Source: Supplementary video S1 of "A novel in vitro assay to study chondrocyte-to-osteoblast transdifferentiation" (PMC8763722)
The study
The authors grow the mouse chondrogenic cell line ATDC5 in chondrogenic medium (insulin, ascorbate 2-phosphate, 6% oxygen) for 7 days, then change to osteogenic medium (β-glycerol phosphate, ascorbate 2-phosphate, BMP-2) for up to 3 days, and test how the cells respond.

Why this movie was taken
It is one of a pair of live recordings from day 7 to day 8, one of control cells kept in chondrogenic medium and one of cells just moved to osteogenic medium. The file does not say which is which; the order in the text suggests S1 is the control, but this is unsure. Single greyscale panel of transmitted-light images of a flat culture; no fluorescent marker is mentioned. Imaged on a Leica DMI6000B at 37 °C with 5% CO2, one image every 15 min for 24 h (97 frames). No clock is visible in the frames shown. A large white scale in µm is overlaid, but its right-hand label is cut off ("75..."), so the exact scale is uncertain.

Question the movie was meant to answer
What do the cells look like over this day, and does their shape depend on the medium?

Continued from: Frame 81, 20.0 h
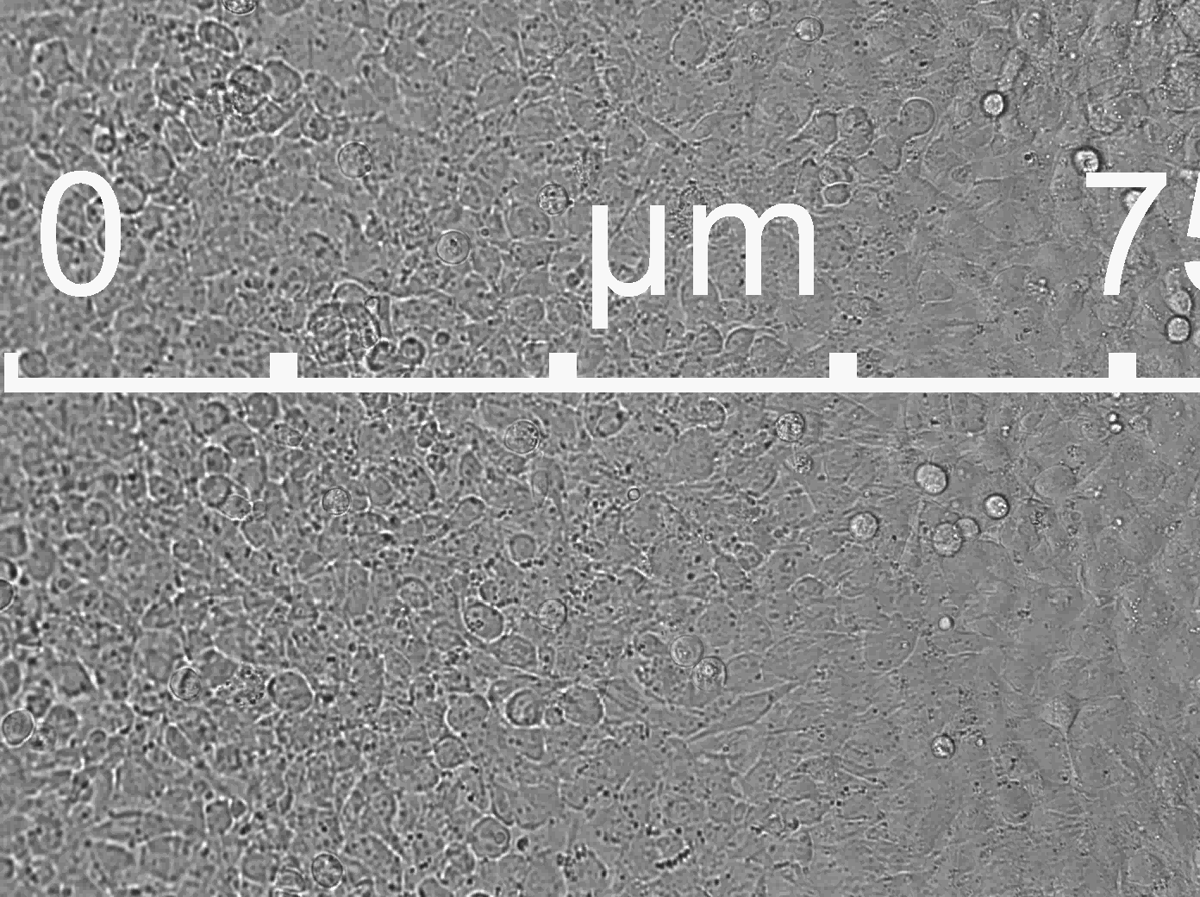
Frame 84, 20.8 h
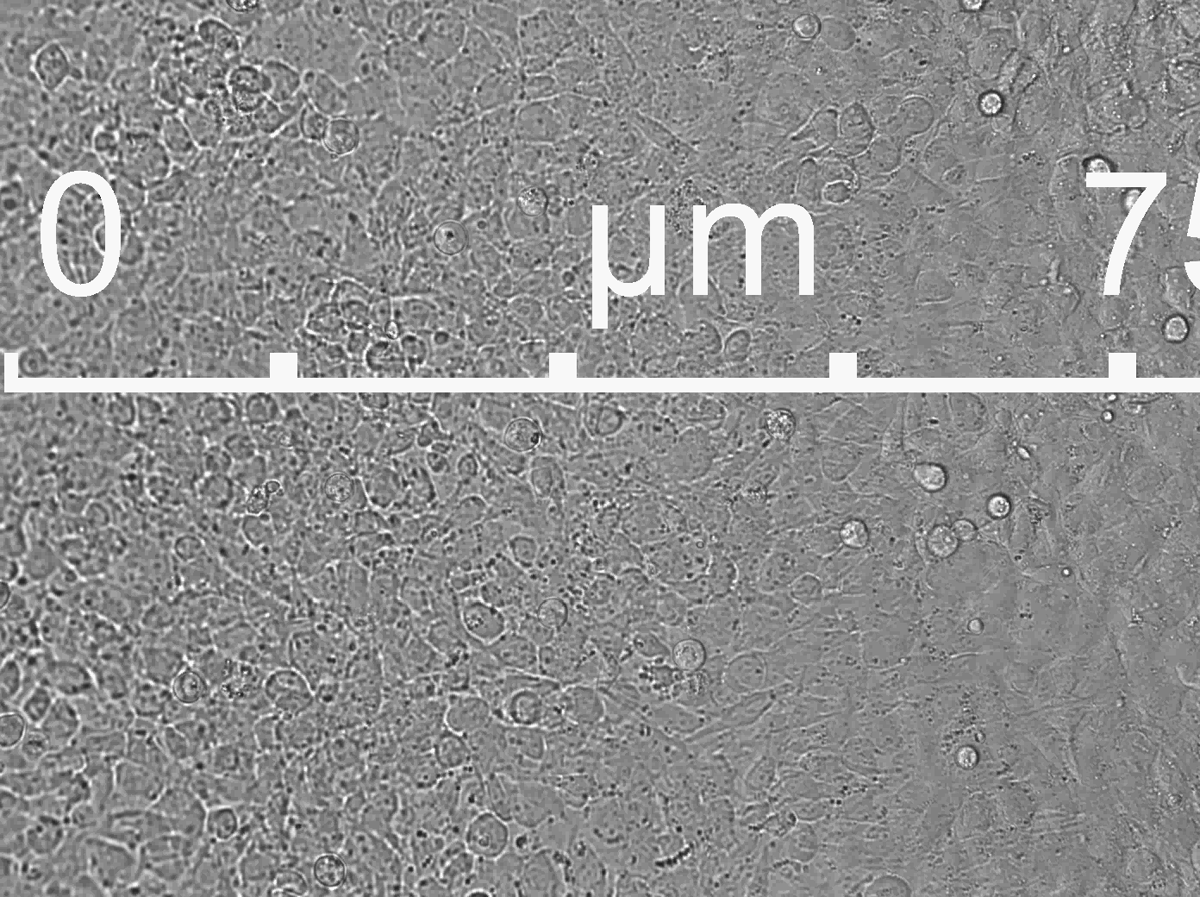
Single cells keep losing shape or adhesion while the sheet holds its layout. Mid-sheet, the touching neighbours are both round until 20.2 h. By 20.5 h the older, grainy one has lost its rim and lies as a granular patch against the smooth one, which stays intact. Breakdown of a cell that had been round for hours, or its detachment, fits this better than respreading.

Just below the bar on the far side, a small spiky body appears at 20.2 h, narrows by 20.5 h and is a compact refractile bead by 20.8 h. A cell pulling in its last processes, probably while shrinking toward apoptosis, would do this. Closer to mid-sheet, a small grainy cell gives way to scattered granules, probably by fragmentation.

The uppermost of the four persistent cells turns from round to egg-shaped, probably through uneven cortical tension or a local attachment, without dividing. Two smaller bodies farther down slide in the same direction, as loosely held cells or debris would. The medium remains undetermined.

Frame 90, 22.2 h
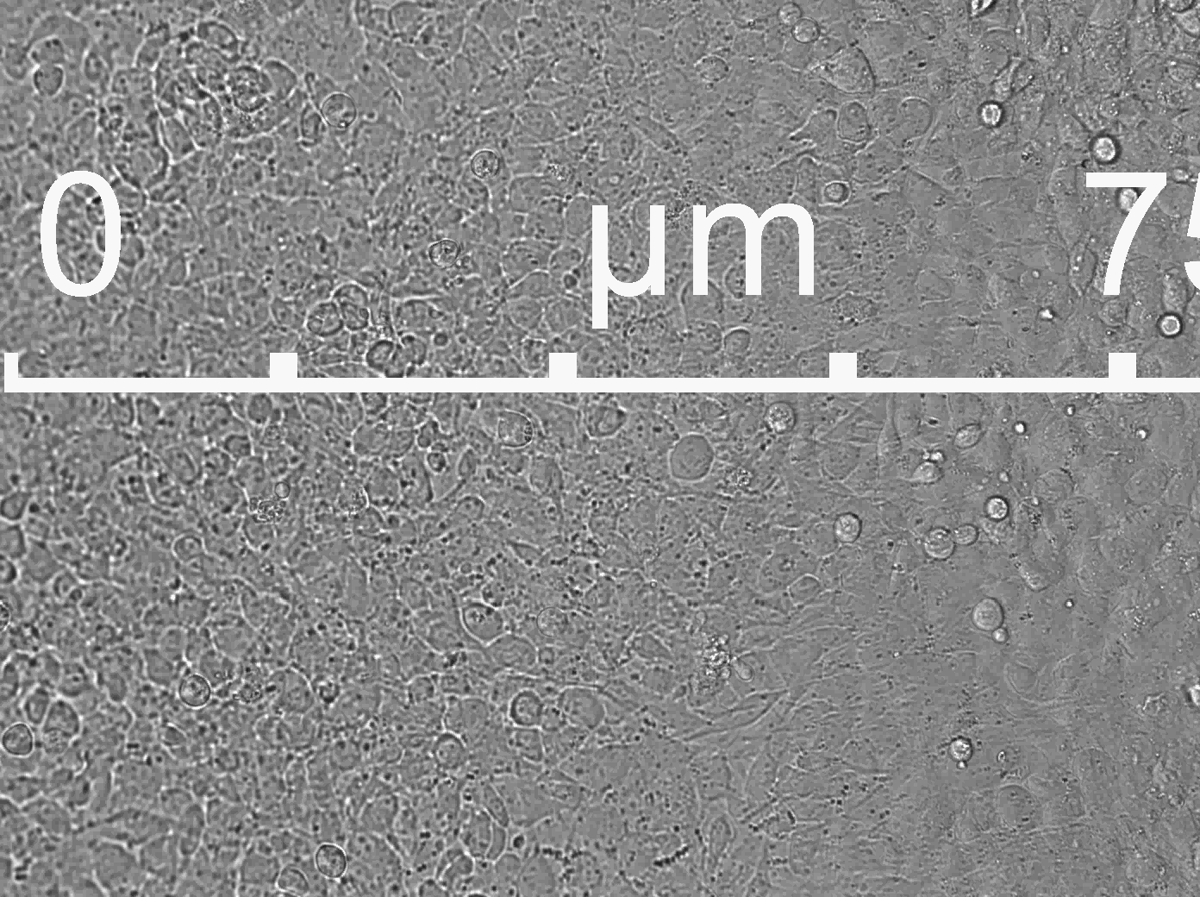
One cell now very probably completes mitosis, others round up, and two break down, so the sheet is both gaining and losing cells. Near the scale's zero, in the upper corner, an angular cell pulls in its processes, is round by 21.0 h, stays spherical to 21.8 h and is two similar cells with a sharp border between them at 22.0 h; both still lie together at 22.2 h, one already flatter. About an hour of rounding and then a clean split is the clearest division so far, although the chromosomes are not visible.

The uppermost of the four persistent cells becomes angular by 21.2 h, bursts into bright lobes by 21.5 h and then shrinks to a duller remnant. Its egg shape, which I put down to uneven tension or attachment, was therefore probably a prelude to apoptosis. Mid-sheet, the survivor of the touching pair also blebs from 21.2 h and ends as granules.

Below the bar on the far side, a faint, flat granular patch at 21.8 h gives way to a large smooth sphere at 22.0 h, a rapid rounding that could be mitotic. The bead beside it was already there before it rounded, so it is not its bud. A large pale sphere mid-sheet stands out from 22.0 h, and a broad teardrop-shaped cell near the upper edge draws up by 22.2 h. The medium remains undetermined.

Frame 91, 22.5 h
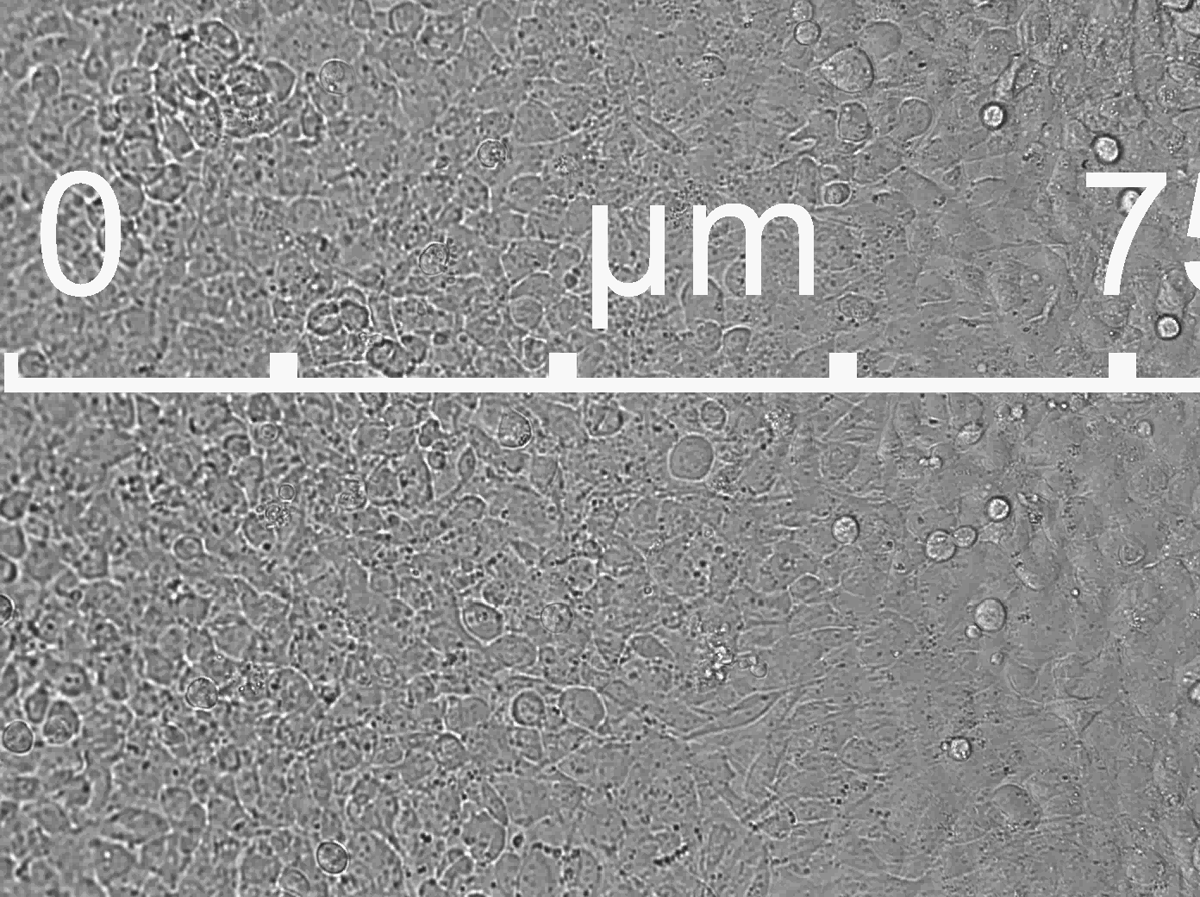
The daughters of the probable division flatten while weakly attached cells keep breaking down. Near the scale's zero, the two cells no longer form a rounded pair: one is reduced to a low outline and the other, though fainter, still has a curved rim. Respreading after cytokinesis explains this best, since one was already flattening fifteen minutes earlier, although defocus could help to hide the rims.

Below the bar on the far side, the remnant of the uppermost of the four persistent cells loses its duller body, leaving only small beads, which supports apoptosis. Toward mid-sheet, a rounded cell just below the bar gives way to a granular cluster, probably by fragmenting. The large pale sphere nearer the zero was already there and stays put, so that cell did not simply slide aside.

The bead beside the large far-side sphere now lies on its opposite lower side while the sphere keeps its place and smooth rim. That confirms a loose fragment or small cell touching it, not a bud. The teardrop-shaped cell near the upper edge stays drawn up but not yet round. Cells are therefore rounding, dividing and breaking down within one short interval, and the medium stays undetermined.

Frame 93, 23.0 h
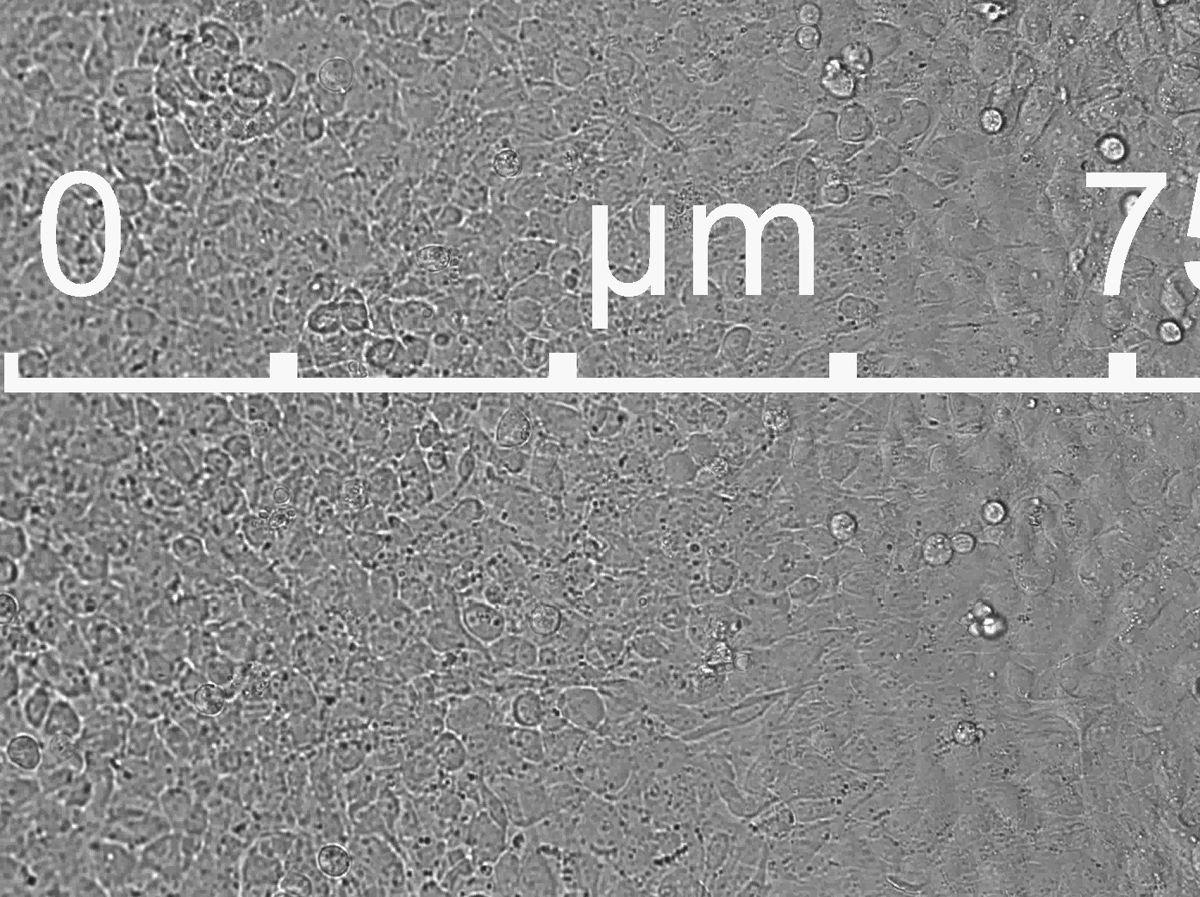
A spread cell near the upper edge rounds up and probably divides, while another sphere breaks into lobes. The broad, teardrop-shaped cell withdraws its pointed end, is nearly round by 22.8 h and is two abutting, refractile, blebbing bodies by 23.0 h. Rounding from a spread shape within an hour and then a split in two fits mitosis; blebs at the poles are known in cytokinesis, where they relieve cortical pressure [PMC6933522]. Apoptosis can also make bright lobes, so the next frames must show whether the two respread.

Below the bar on the far side, the large sphere that had rounded suddenly at 22.0 h stays smooth through 22.8 h and is a cluster of bright lobes by 23.0 h, at least two of them large. The same timing makes division possible here too, but several smaller lobes keep apoptotic blebbing in play. The bead beside it is a separate body.

Mid-sheet, a large, pale sphere just below the bar loses its rim after 22.8 h, leaving only faint outlines and a few granules. Rapid respreading, rupture or detachment could each explain this.

The small round cells above the lobed cluster stay intact, so prolonged rounding does not by itself mean imminent death. None of these events identifies the medium.

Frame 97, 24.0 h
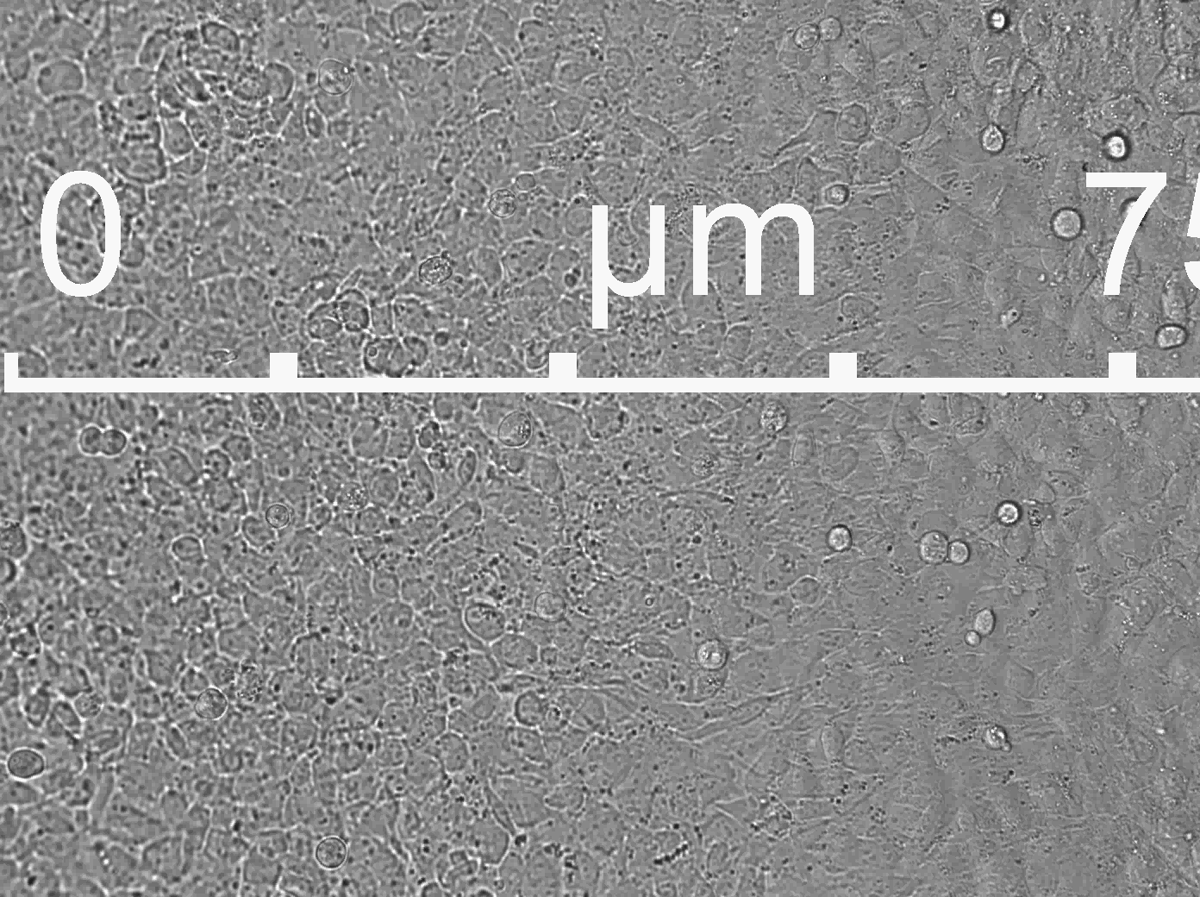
At the end of the day one division is completed and single cells still round up, within a sheet that shows no net flow. Near the upper edge, the two blebbing bodies are two pale, flattened cells side by side by 23.2 h, and both merge into the layer by 24.0 h. Blebs that disappear within 15 minutes as two cells respread point to cytokinesis, not death.

The lobed cell below the bar is harder to read. It is two round bodies at 23.2 h; one becomes a thin crescent against the other at 23.5 h, and a single bumpy body, then a smooth oval narrower than the original sphere, remains at 24.0 h beside the old bead. One daughter flattening out of sight would fit, but so would apoptotic shrinkage.

Beside the far scale label, a flat, granular cell emerges by 23.5 h, bulges by 23.8 h and is a smooth sphere by 24.0 h. Rounding this fast fits rising cortical tension before mitosis, or loss of adhesion. Near the scale's zero, two equal, touching lobes at 24.0 h are possible daughters, though no parent was followed. Mid-sheet, a sphere replaces a granular cluster, so that cluster may not have been the end of a cell.

Over 24 hours polygonal and spindle cells persist without a clear collective shape change, which does not identify the medium.

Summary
ATDC5 chondroprogenitors form a crowded, probably multilayered sheet, held in place by contacts and, most likely, the matrix that such cells are known to secrete. Focus shifted during the first hours, so the start is hard to compare with later frames. From 7.2 to 24.0 h the sheet shows no net flow: patches that can still be recognised after three hours have moved only about a tenth of a rounded cell's diameter. The fine pattern of granules and outlines does reshuffle over hours, so cells stay active in place.

The visible events are mostly in single cells. Some stay round for hours without dividing, and others slide without protrusions, probably moved passively. Several probably divide: two at 7.0-7.8 h, one at 18.0-18.2 h, one at 21.0-22.5 h and one at 22.2-23.2 h. In each, one rounded cell gives two, and most of the pairs flatten again. Others bleb, fragment or vanish without leaving two spread cells, as at 12.2-13.8 h, 15.8-17.0 h and 21.2-22.5 h, probably by apoptosis, though no death marker confirms it. Division and death together may slowly renew the culture; insulin-containing medium is known to promote ATDC5 proliferation [PMC4000943]. The balance was not counted.

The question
The movie answers this partly. It shows what the cells look like: a mixed sheet of polygonal, rounded and some spindle-shaped cells, with scattered refractile round cells. Comparing 7.2, 12.0, 20.0 and 24.0 h, I see no collective change of shape. The 0.0 h frame is a weak baseline because its focus differs, so an early or gradual change could be missed.

The paired recording (S2) also shows a crowded sheet with an early focus shift, scattered round cells and no obvious collective shape change over the same day. Shape on this timescale therefore seems to depend little on the medium, but this is one field per movie, individual cell shapes were not measured, and which movie is the control is uncertain. S2's fine pattern reshuffles somewhat faster, which could reflect movement, density or image quality. Similar shapes do not exclude BMP-2 responses in gene expression.

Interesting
First, bright lobes mean two different things here. At 7.0 and 23.0 h a sphere becomes lobed and is two pale, flattening cells within 15-30 minutes, as expected of blebbing during cytokinesis. At 12.5 and 16.0 h the lobes last for most of an hour or longer and the cell is lost, as expected of apoptosis, in which caspase-cleaved ROCK1 drives contraction and blebbing [PMC8087448]. I am fairly confident of the contrast, less so for single cells such as the far-side one at 23.0 h. A live DNA label with a caspase-3/7 dye would test it.

Second, a group of rounded cells just below the bar on the far side outlasts normal mitosis, and some remain intact. They could be poorly attached survivors or cells arrested in mitosis; I favour weak adhesion, moderately. Live DNA and tubulin labels, plus replating, would separate these.

Third, tight clusters of rounded cells near the scale's zero persist from 7.2 to 24.0 h, while spindle cells lie mid-sheet. The clusters may be early cartilage nodules. My confidence is low, since focus differs across the field; z-stacks with Alcian blue and Sox9 or collagen II staining would test it.

